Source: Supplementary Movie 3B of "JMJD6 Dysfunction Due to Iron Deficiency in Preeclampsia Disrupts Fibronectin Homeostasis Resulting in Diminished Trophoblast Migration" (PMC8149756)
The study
The authors study fibronectin, iron and the oxygen- and iron-dependent enzyme JMJD6 in human placenta and preeclampsia. Placental mesenchymal stromal cells (pMSCs) lay down extracellular matrix, the cells are removed, and HTR-8/SVneo cells, a human extravillous trophoblast line, are grown to confluence on that matrix and scratched with a 200-µl pipette tip.

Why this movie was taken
It belongs to a pair comparing matrix from preeclamptic pMSCs given vehicle (DMSO) or 1 µM Hinokitiol, a compound that promotes iron transport. By file order this is probably the Hinokitiol member, but the file has no descriptive caption and the frames no labels, so the condition is not certain. Single panel, transmitted-light greyscale, no fluorescent marker; the vertical cell-free band in the first frame is the scratch. The methods give one image every 15 min for 18 h; the file has 62 frames, so its exact span is uncertain. No clock or scale bar is visible.

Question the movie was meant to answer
How do the trophoblast cells bordering the scratch behave over time on this matrix, and does the wound area change, and at what rate?

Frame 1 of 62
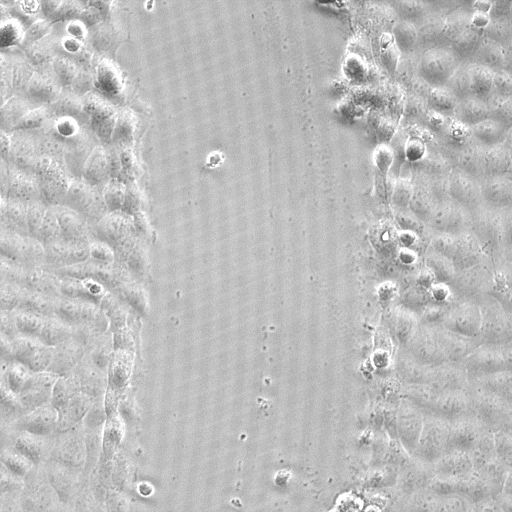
The system is a confluent sheet of HTR-8/SVneo trophoblasts, a model of the extravillous cells that invade the maternal decidua, on matrix left by preeclamptic placental stromal cells. Cells of this kind grip fibronectin-rich matrix through integrins. When neighbours are lost, border cells typically polarise toward the free space, extend actin-driven lamellipodia and pull forward on new adhesions, with followers behind. The experiment asks how well this matrix supports that response. Hinokitiol, if this is the treated member, could act through the matrix by restoring iron supply to enzymes such as JMJD6 in the stromal cells that made it, but one movie cannot show that.

The sheet is now freshly wounded and has barely responded. A cell-free lane takes up a little under half the field's width, and few border cells show a broad, flat protrusion into it. One margin is fairly compact, with some cells stretched along the cut. The other is torn, with clumped debris, rounded cells and a teardrop-shaped cell still tethered by thin processes, probably partly detached by the tip. Behind the margins the cells remain tightly packed. Paired round cells could be finishing division or merely loosened. Whether the tip also stripped matrix from the lane cannot be seen.

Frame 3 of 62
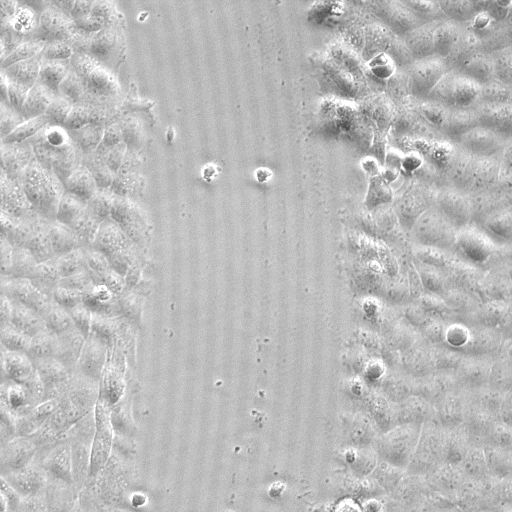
The wound margins are starting to spread, and the trophoblasts have already taken back roughly a twentieth of the lane, nearly all of it on the torn side. Allowing for a drift of the field, flat, thin cytoplasm appears beyond the debris and the torn margin moves inward, while the opposite margin stays almost in place apart from one border cell that now reaches a short protrusion into the lane. This early gain on the torn side probably includes cells re-spreading after the tip had peeled or crushed them, as well as true advance. Such protrusions are probably actin-driven and need new integrin contacts with whatever matrix the tip left.

The tethered cell's neighbourhood is rearranging quickly. Its long process is lost amid a cluster of rounded cells, and a flattened, angular cell then appears beside them, so some cells there are probably re-adhering, although individual identities are uncertain.

The paired round cells near both margins have flattened back into the sheet, which favours division over injury. Deeper in the sheet, one cell drew in to a point and then became spherical, probably entering mitosis. A second round body in the lane probably settled there; it did not migrate from an edge.

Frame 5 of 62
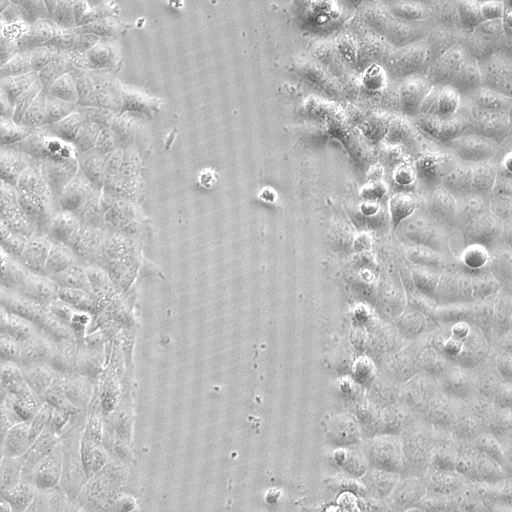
The border trophoblasts are advancing into the lane, and unevenly: the lane has lost about an eighth of its starting area, most of it to the torn side. There flat cells and the clumped material both edge inward along much of the margin. On the compact margin, the cell with the short protrusion has followed it with its thicker body, while a thin process appears farther along, but the rest of that edge hardly moves. This fits protrusion followed by adhesion and contraction in a few cells on one side, and broad spreading on the other.

The cluster near the tear has not settled: the angular cell I took as re-adhering rounds up again, so that attachment was unstable. A teardrop-shaped cell with a trailing tail appears nearby; its origin is unclear.

Proliferation continues behind the margin. The cell that drew in to a point and rounded up becomes two small round bodies at the same spot within one frame, so it was entering mitosis as I suspected; the two remain together, although their small size leaves death by fragmentation possible. A nearby domed cell has become spherical and stays so, fitting mitotic entry. Division could add cells, but the early advance needs only spreading and migration.

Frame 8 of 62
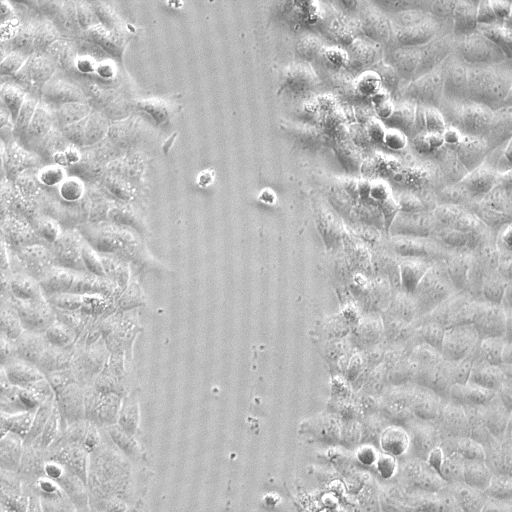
The trophoblasts are now closing the wound from both sides while dividing often behind the front. Debris stuck in the lane has stayed in place, so the advance is real. On the compact margin the leading cell moves its body farther out, with fine processes ahead of it, and the thin process farther along has become a broader protrusion, probably anchored by new adhesions. Flat lamellae also spread from the torn margin, yet the lane remains wide.

The sphere deep in the sheet splits into two equal bodies within one frame and both soon flatten, confirming mitosis. The small paired bodies also flatten, making death by fragmentation unlikely. New pairs form from spheres on both sides of the wound. The teardrop cell rounds up and becomes two bodies, one regaining a tail, so I now read its shape as probable mitotic retraction, not poor attachment. Rapid re-spreading suggests this matrix supports adhesion, but division's contribution to closure remains unmeasured.

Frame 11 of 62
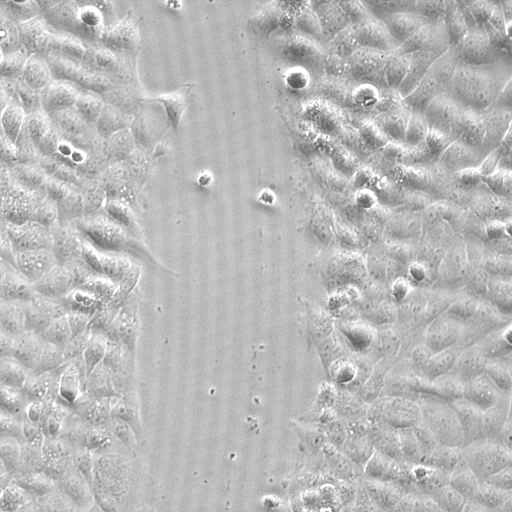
The trophoblasts keep closing the lane slowly, in different ways on its two sides. On the compact margin only a few leaders crawl: the leading cell moves farther out but stays joined to the sheet by a drawn-out strand, and the edge behind it bows into a smooth arc. This suggests tension carried through cell-cell contact and probably actomyosin. Farther along, the long process extends while its body lags, and the edge between and below these leaders hardly moves. The torn margin advances along most of its length, with a new tapered lamella, and so supplies most of the closure outside the leaders.

Division now reaches the front: a granular border cell on the torn side rounds into a sphere, probably entering mitosis and pausing its migration. Deeper in, two spheres split into pairs; one pair has already flattened, while the other, formed from a dark retracted cell, is still round.

Not all rounding ends in division. One retracted cell becomes a small, crumpled, refractile body, probably dying, and a vacuolated sphere near the tear never re-spreads, suggesting damage.

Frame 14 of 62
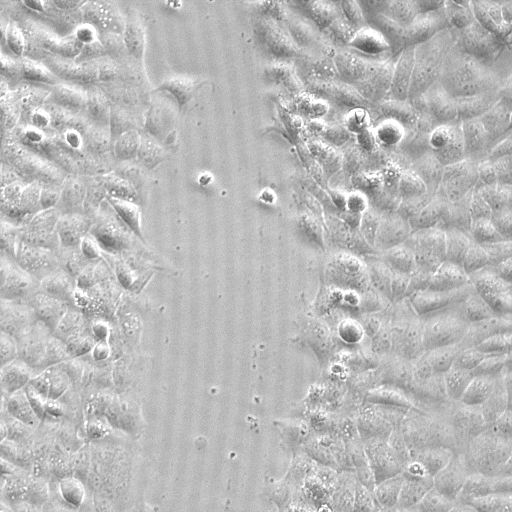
The trophoblasts keep narrowing the lane, and followers are now catching up with the leaders. On the compact margin, the upper leader spreads into a broader, fan-shaped cell, while flat cells fill the gap behind it. This makes it part of a collective front, probably still joined by cell-cell contacts. Farther along, the long process has stalled instead of pulling its body out, so protrusion alone does not guarantee advance. On the torn margin, thin cells stretch along the edge and send fine processes into the lane; debris there stays fixed. Since the first frame the two margins have advanced about equally beside the upper leader, each by roughly a tenth of the field's width, but lower down almost all the gain has come from the torn side.

Division continues at the front without stopping it. The sphere at the upper torn border splits, and its daughters flatten within about two frames. Deeper pairs also re-spread, and the dark retracted cell near the torn edge is now a full sphere, probably in mitosis. Another torn-side sphere instead collapses into a blebbed cluster, probably dying. The vacuolated sphere still fails to spread, which supports damage.

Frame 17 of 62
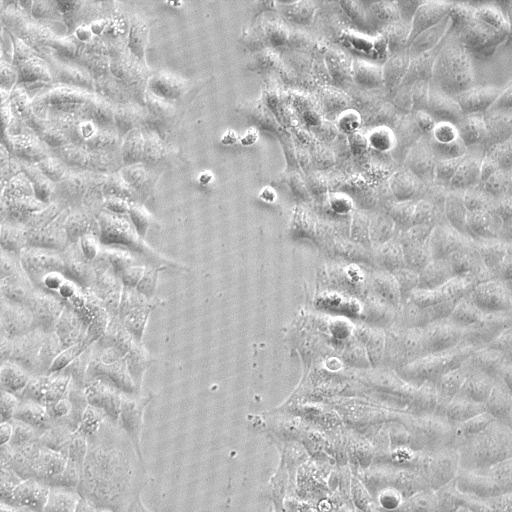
The trophoblasts keep narrowing the lane, and division at the very edge costs the front little time. On the compact margin, a dark, retracted border cell becomes a sphere, splits one frame later and has largely flattened by the next, so its mitotic shape change and re-adhesion are fast. Beside it, the long process lengthens again and now tapers from a thick cell body; its stall was only a pause, probably until new adhesions could bear load.

The torn margin replaces ragged edges with broad, smooth-rimmed lamellae, one reaching debris that stays fixed in the lane. This suggests that actin-driven spreading is now shared by several border cells.

Deeper spheres also divide on both sides, though one torn-side mitotic candidate remains round throughout, making delay or damage possible. The blebbed cluster I called dying shrinks to a small refractile ring, which supports death. Just above it, a separate dark pair broadens, while a granular neighbour shrinks into a blebbed body, probably also dying. Two bodies appearing suddenly in the lane probably settled there rather than migrated.

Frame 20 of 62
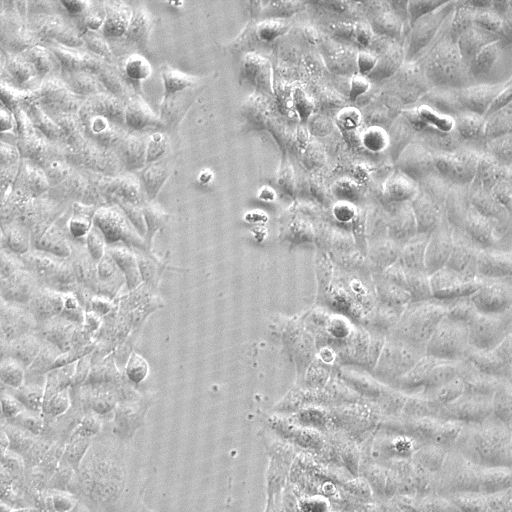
The trophoblasts keep narrowing the lane, most clearly in its upper part, where the compact-side leader sends its fan farther forward and a torn-side cell now extends a tapered process toward it. A follower just behind the leader rounds up and opens a gap there, so the leader advances although local cell-cell support has probably weakened.

Protrusion is reversible: the long process withdraws, leaving a thin strand, probably a retraction fibre, while its body thickens. Its adhesions apparently never held enough load to pull the cell outward. Elsewhere, the torn side spreads new lamellae, but its smooth concave stretch hardly moves.

Divisions continue in the torn-side sheet. One cell rounds and splits within about two frames, and its daughters already regain tails; another is pinched in cytokinesis. Several neighbouring spheres stay round throughout, suggesting mitotic delay or damage. The small refractile ring left by the blebbed cell does not re-spread, which supports its death, while the dark pair above it flattens. Two granular bodies shift far along the lane, too fast for crawling, so they are probably loose dead cells.

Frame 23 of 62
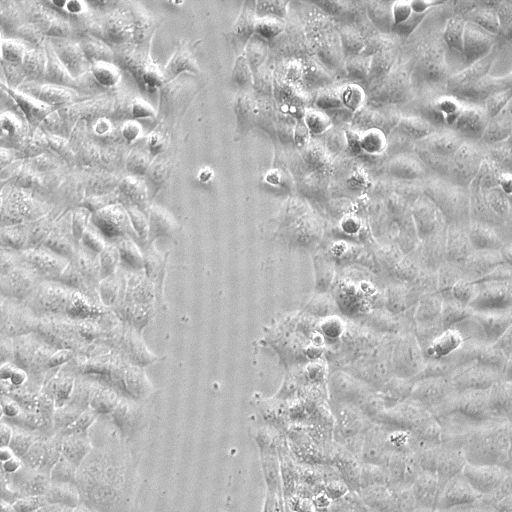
The trophoblasts keep advancing, but the upper leaders have backed off rather than met. The compact-side leader loses its forward-pointing process and forms a broader, ruffled edge, while the opposing tapered process also withdraws, probably because neither was firmly anchored. The follower's rounding was mitosis: it splits within one frame, and a re-spread cell then rejoins the leader, so the loss of cell-cell support I suggested was brief.

Lower on the compact margin, another border sphere divides just as fast, and flat cells with pointed protrusions now occupy its site, slightly farther into the lane. Division and edge advance are therefore compatible here. Torn-side lamellae broaden and one spreads around fixed debris, yet the concave stretch still barely moves.

Deeper, a domed cell splits and flattens within two frames, but the pinched cell gives compact, irregular bodies without clear re-spreading, so failed division or death is possible. Several spheres stay round, strengthening the case for arrest or damage.

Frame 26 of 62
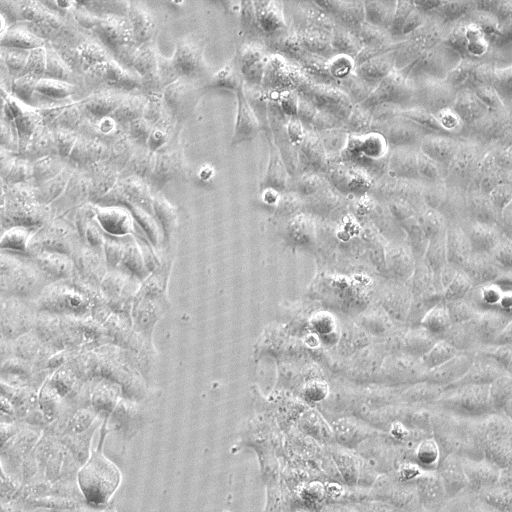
The trophoblasts have made their first bridge across the lane. In its upper part, the compact-side leader re-extends and meets a torn-side cell within one frame. The contact holds, with a smooth concave arch beneath it that suggests shared tension, perhaps actomyosin in a forming cell-cell junction. The retreat I described was therefore brief. Just below, torn-side cells stretch along the lane instead of straight across it. Lower on that margin, lamellae nearly enclose a small bare patch and another reaches fixed debris, while the larger concave stretch still lags.

Advance is not uniform: a very large flat cell on the lower compact margin contracts within two frames into a flask shape with a long neck, locally reopening space. This probably reflects pre-mitotic retraction, though adhesion failure remains possible.

Elsewhere, several spheres split; two sets of daughters flatten rapidly. One torn-side sphere becomes a blebbed cluster, possibly dying, though nearby debris obscures its fate. The vacuolated sphere and a few others stay round.

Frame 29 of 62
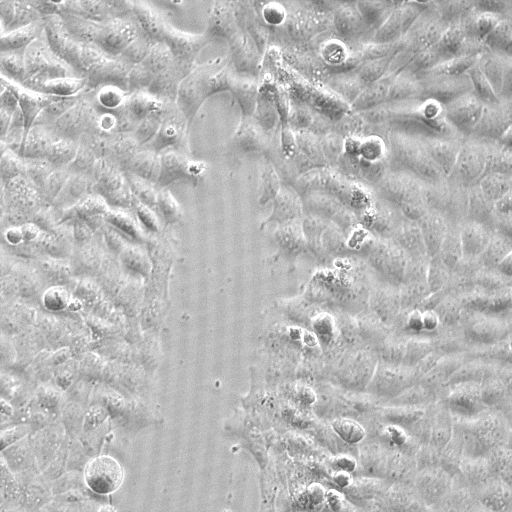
The trophoblasts are consolidating their first bridge, probably as its cell-cell contacts mature. More cells now span the lane there, and a rim curves around an oval bare space below, as expected of a front under shared tension. Torn-side cells have filled the small patch their lamellae had nearly enclosed, and the margin below the bridge moves inward. The lagging concave stretch is shallower, but most of the lane remains open.

The large flask-shaped cell has become a sphere still held by a thin strand, which favours mitotic rounding over adhesion failure. It has not divided, however, and a neighbour already pushes a pointed process into the lane above it.

Behind the compact margin, a dark, retracted cell splits within one frame, and elongated daughters rejoin the sheet by the next. On the torn side, a domed cell divides but its pair stays round, while another pair flattens quickly. The vacuolated sphere remains round, and the blebbed cluster only changes shape, supporting damage or death rather than delayed spreading.

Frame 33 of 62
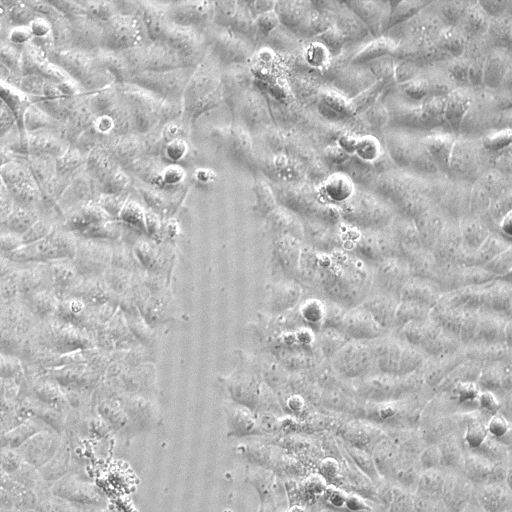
The trophoblasts extend closure downward from the bridge. A torn-side lamella pushes beneath the arch until thin cytoplasm covers most of the oval bare pocket, so crawling, probably assisted by tension along the arch, closes this part. The lower torn margin also fills more of its lagging concavity, and the middle of the lane narrows by about a fifth, almost entirely from the torn side.

The large sphere on the lower compact margin did not divide productively. It becomes a lobed cluster within one frame, briefly puts out thin processes, then breaks into many small vesicles, fitting apoptotic-like death, perhaps after failed or multipolar mitosis. Its loss removes a potential leader there.

Other divisions succeed: beside the bridge a border cell rounds and splits over about two frames, two torn-side spheres become pairs, and older pairs flatten within a frame. Another torn-side sphere shows a dark central bar, probably a metaphase plate. The granular elongated cell near the upper tear collapses into a blebbed clump, probably dying, while the long-lived spheres remain round.

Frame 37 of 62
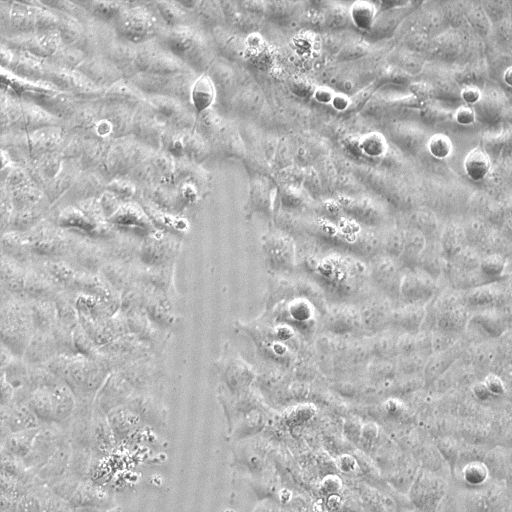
The trophoblasts are now narrowing the lower lane from the compact margin and the middle from the torn side. On the lower compact margin, flat cells advance past the vesicles of the dead sphere, which break apart and scatter, so neighbours have compensated for that lost leader. On the torn side a border cell extends a pointed process. The upper front makes little net progress, but its thin cytoplasm gives way to a better-defined, arched cell rim, probably a sturdier front under tension.

Division now reaches the bridge itself: a flat cell there narrows, then rounds into a lemon shape with a dark central bar, probably a metaphase plate, held at both ends by thin processes, probably retraction fibres. The bridge holds, presumably because neighbours bear the load. The earlier barred sphere splits within one frame and flattens by the next, confirming that reading. Two more torn-side cells round and split within about two frames.

The vacuolated sphere near the upper tear, round since the start, finally collapses into a blebbed clump, which confirms that it was damaged and probably dying. The bright, angular body inside it persists in the clump, so it was probably a solid inclusion or debris, not a vacuole. A small pair beside the torn edge still fails to spread; one of the two is the remnant of the cell that blebbed early on.

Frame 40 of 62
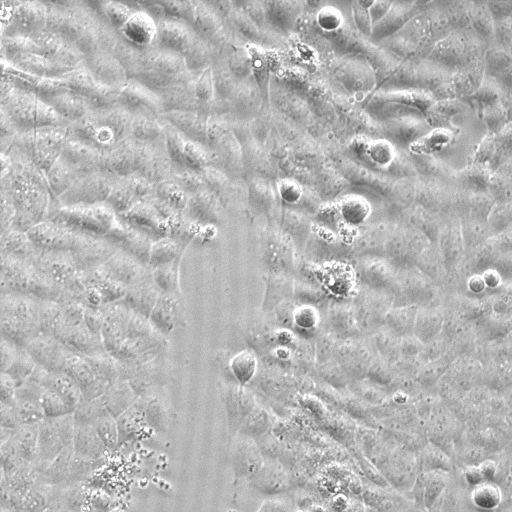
The trophoblasts extend closure downward from the bridge, where compact-side cells push under the arch and narrow the upper pocket, while the middle and lower lane change little. The lemon-shaped bridge cell splits within one frame and its daughters flatten over the next two, confirming the metaphase reading and showing that the bridge keeps its continuity through a division.

Rounding now costs the torn front some ground. Its pointed border cell first extends its process, then retracts into a teardrop on a thin tail, probably entering mitosis, and another edge cell rounds above it.

Deeper in, two more cells divide, one going from domed to paired spheres over about three frames. One torn-side sphere, round for only about four frames, pinches into a dumbbell, but one half then blebs and the other darkens and crumples instead of spreading at once, so a faulty division or death is possible. It is not one of the long-lived spheres, which stay round. Nearby, a granular cell swells around a vacuole-like bright body, then breaks into blebs, probably dying. A smooth patch beside the crumpled cell may be a small new gap in the sheet.

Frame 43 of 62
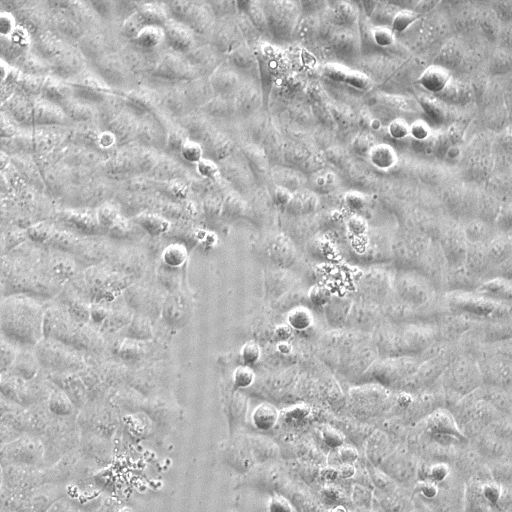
The trophoblasts are in a burst of division on both sides, while the lane narrows only slightly, mostly as compact-side cells inch forward. The teardrop-shaped border cell becomes a sphere, elongates and splits over three frames, confirming pre-mitotic retraction. Another edge cell has rounded just below it, and one below the bridge on the opposite margin, so several potential leaders are probably pausing together as mitosis loosens their adhesions. The bridge holds even as a cell behind it divides.

Deeper on the torn side, a spread cell becomes a lemon shape with dark central bars, probably a metaphase plate, and splits one frame later. A large sphere amid debris also divides, one daughter beginning to flatten. The smooth gap fills in, probably by neighbours spreading; the crumpled cell beside it flattens or disperses, so my reading of its death is less certain. The vesicle-filled cell near the lane breaks apart further, fitting death, while one long-lived sphere and the small pair stay round.

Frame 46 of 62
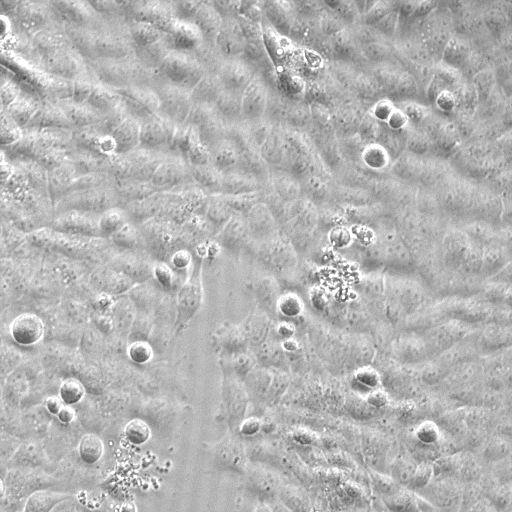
The trophoblasts narrow the upper pocket despite widespread division. Below the bridge, a compact-side cell stretches into a spindle along the lane while cells under the arch fill its top. On the torn margin, the daughters of the teardrop cell flatten within about two frames and a ruffled, flat edge appears at their site, so the mitotic pause I described was short here. The lower lane stays open.

The border sphere below the bridge splits within one frame, but its daughters are only beginning to elongate. Several compact-side cells behind the lower front round up, including one with a dark bar, probably a metaphase plate; clustered mitoses may temporarily limit pushing there. A very large flat cell becomes an outsized sphere and remains undivided, possibly polyploid.

On the torn side, one deep cell goes from dark and retracted to sphere to pair over successive frames, and older pairs re-spread. The persistent sphere and small pair remain round, still fitting arrest or damage.

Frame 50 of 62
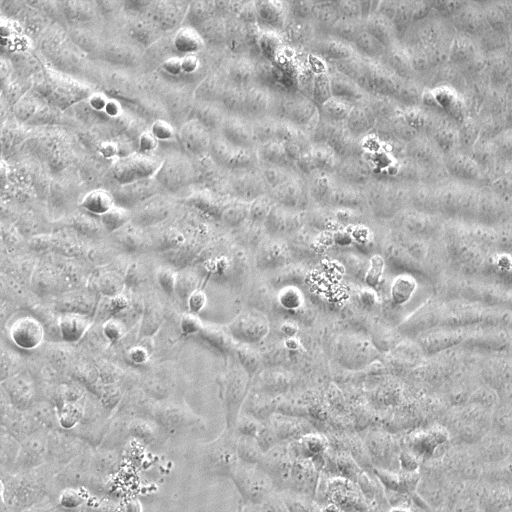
The trophoblasts form a second bridge across the lane, using a cell that has just divided. The spindle-shaped cell below the first bridge retracts onto thin processes, rounds within two frames and splits by the next, so its stretching was probably partly pre-mitotic retraction. Meanwhile a torn-side cell extends toward it and meets the lower daughter, enclosing a small bare pocket. The other daughter still hangs from a strand, probably a retraction fibre.

Lower down, the clustered compact-side mitoses resolve: several spheres split or flatten, and broad, thin cytoplasm then spreads toward the torn edge, narrowing the lane. This supports my suggestion that rounding limited advance only briefly. New dark-barred cells behind the front suggest further metaphases.

Amid the debris, a barred sphere splits, though its daughters' fate is unclear. A long-lived torn-side sphere blebs and collapses within two frames, fitting death after arrest or damage. The outsized sphere remains undivided.

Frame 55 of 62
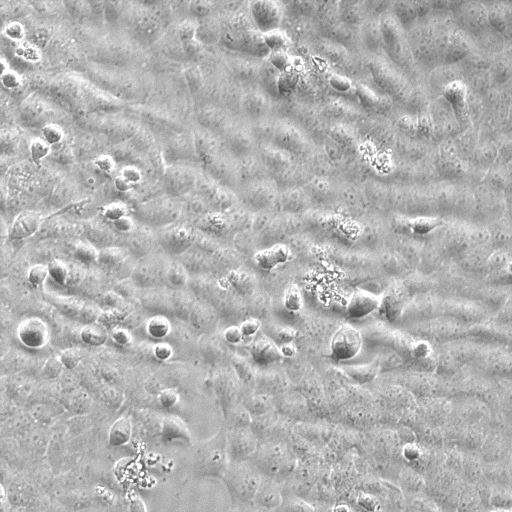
The trophoblasts have sealed the small pocket between the two bridges: thin cytoplasm covers it within about two frames as the spindle cell's daughters flatten into the sheet. The upper lane is now continuous. Below it, lamellae from both margins meet, and a new arched rim separates a small bare pocket from the lower opening, so closure again proceeds by bridging, then filling.

Division occurs right at this front. A compact-side border cell narrows, rounds with a dark bar, probably a metaphase plate, and splits a frame later; its lower daughter already fans out beside the pocket. Deeper in, one cell goes from teardrop to flattened daughters in three frames, while a barred neighbour holds its plate about three frames before dividing.

Other mitoses look abnormal. A barred sphere gives blebbed bodies, and a large torn-side sphere shows crossed dark bars, possibly a multipolar spindle. The persistent sphere by the debris shrinks and turns granular, probably dying; the outsized sphere remains undivided.

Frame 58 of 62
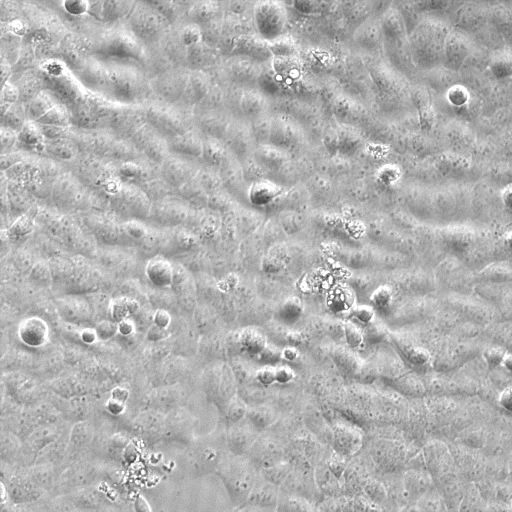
The trophoblasts keep shrinking the second small pocket, again by spreading beneath a bridge. The fan-shaped daughter flattens beside it within about a frame, and what remains by now is a smaller smooth oval with a rim, either bare or covered only by very thin cytoplasm. The lower opening narrows little. On the compact border, the teardrop cell rounds and splits within two frames, then its daughters flatten. The sphere just above divides next, so successive mitoses do not break the closed part of the front.

The large torn-side sphere with crossed bars separates into about three bodies within one frame, supporting a multipolar spindle. At least one flattens, so unequal division need not cause immediate death, though chromosome missegregation is likely. Its neighbour rounds and splits within two frames, and the barred compact-side sphere also divides. A lumpy paired body near the debris flattens into a granular cell, so blebbing alone was weak evidence of death. The persistent sphere crumples into the debris, fitting death; the outsized sphere remains undivided.

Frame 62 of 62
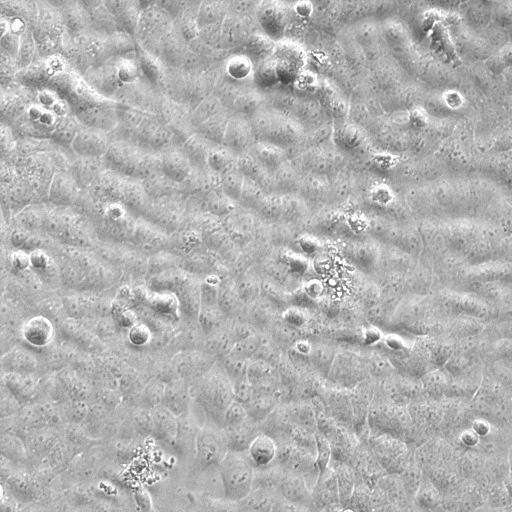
The trophoblasts end the movie with the upper and middle lane essentially closed. A smaller opening remains low down, where torn-side cells have spread inward and narrowed it, while the compact-side border beside the fixed vesicles barely moves. A sphere with a dark bar, probably a metaphase plate, now sits just behind the advancing torn-side front.

Division stays frequent. The central teardrop cell splits and flattens within about two frames; beside the debris, two more spheres split, and a third gives daughters that soon elongate. Other mitoses look abnormal: an upper compact-side sphere becomes a cluster of four bodies over two frames, suggesting multipolar division, although fragmentation is possible. On the upper torn side, a large sphere abruptly crumples, probably dying, and the vacuolated cell at the debris disperses into vesicles. The outsized sphere never divides.

This matrix therefore supports substantial closure by crawling and bridging, with proliferation alongside; any Hinokitiol effect requires comparison with the paired movie.

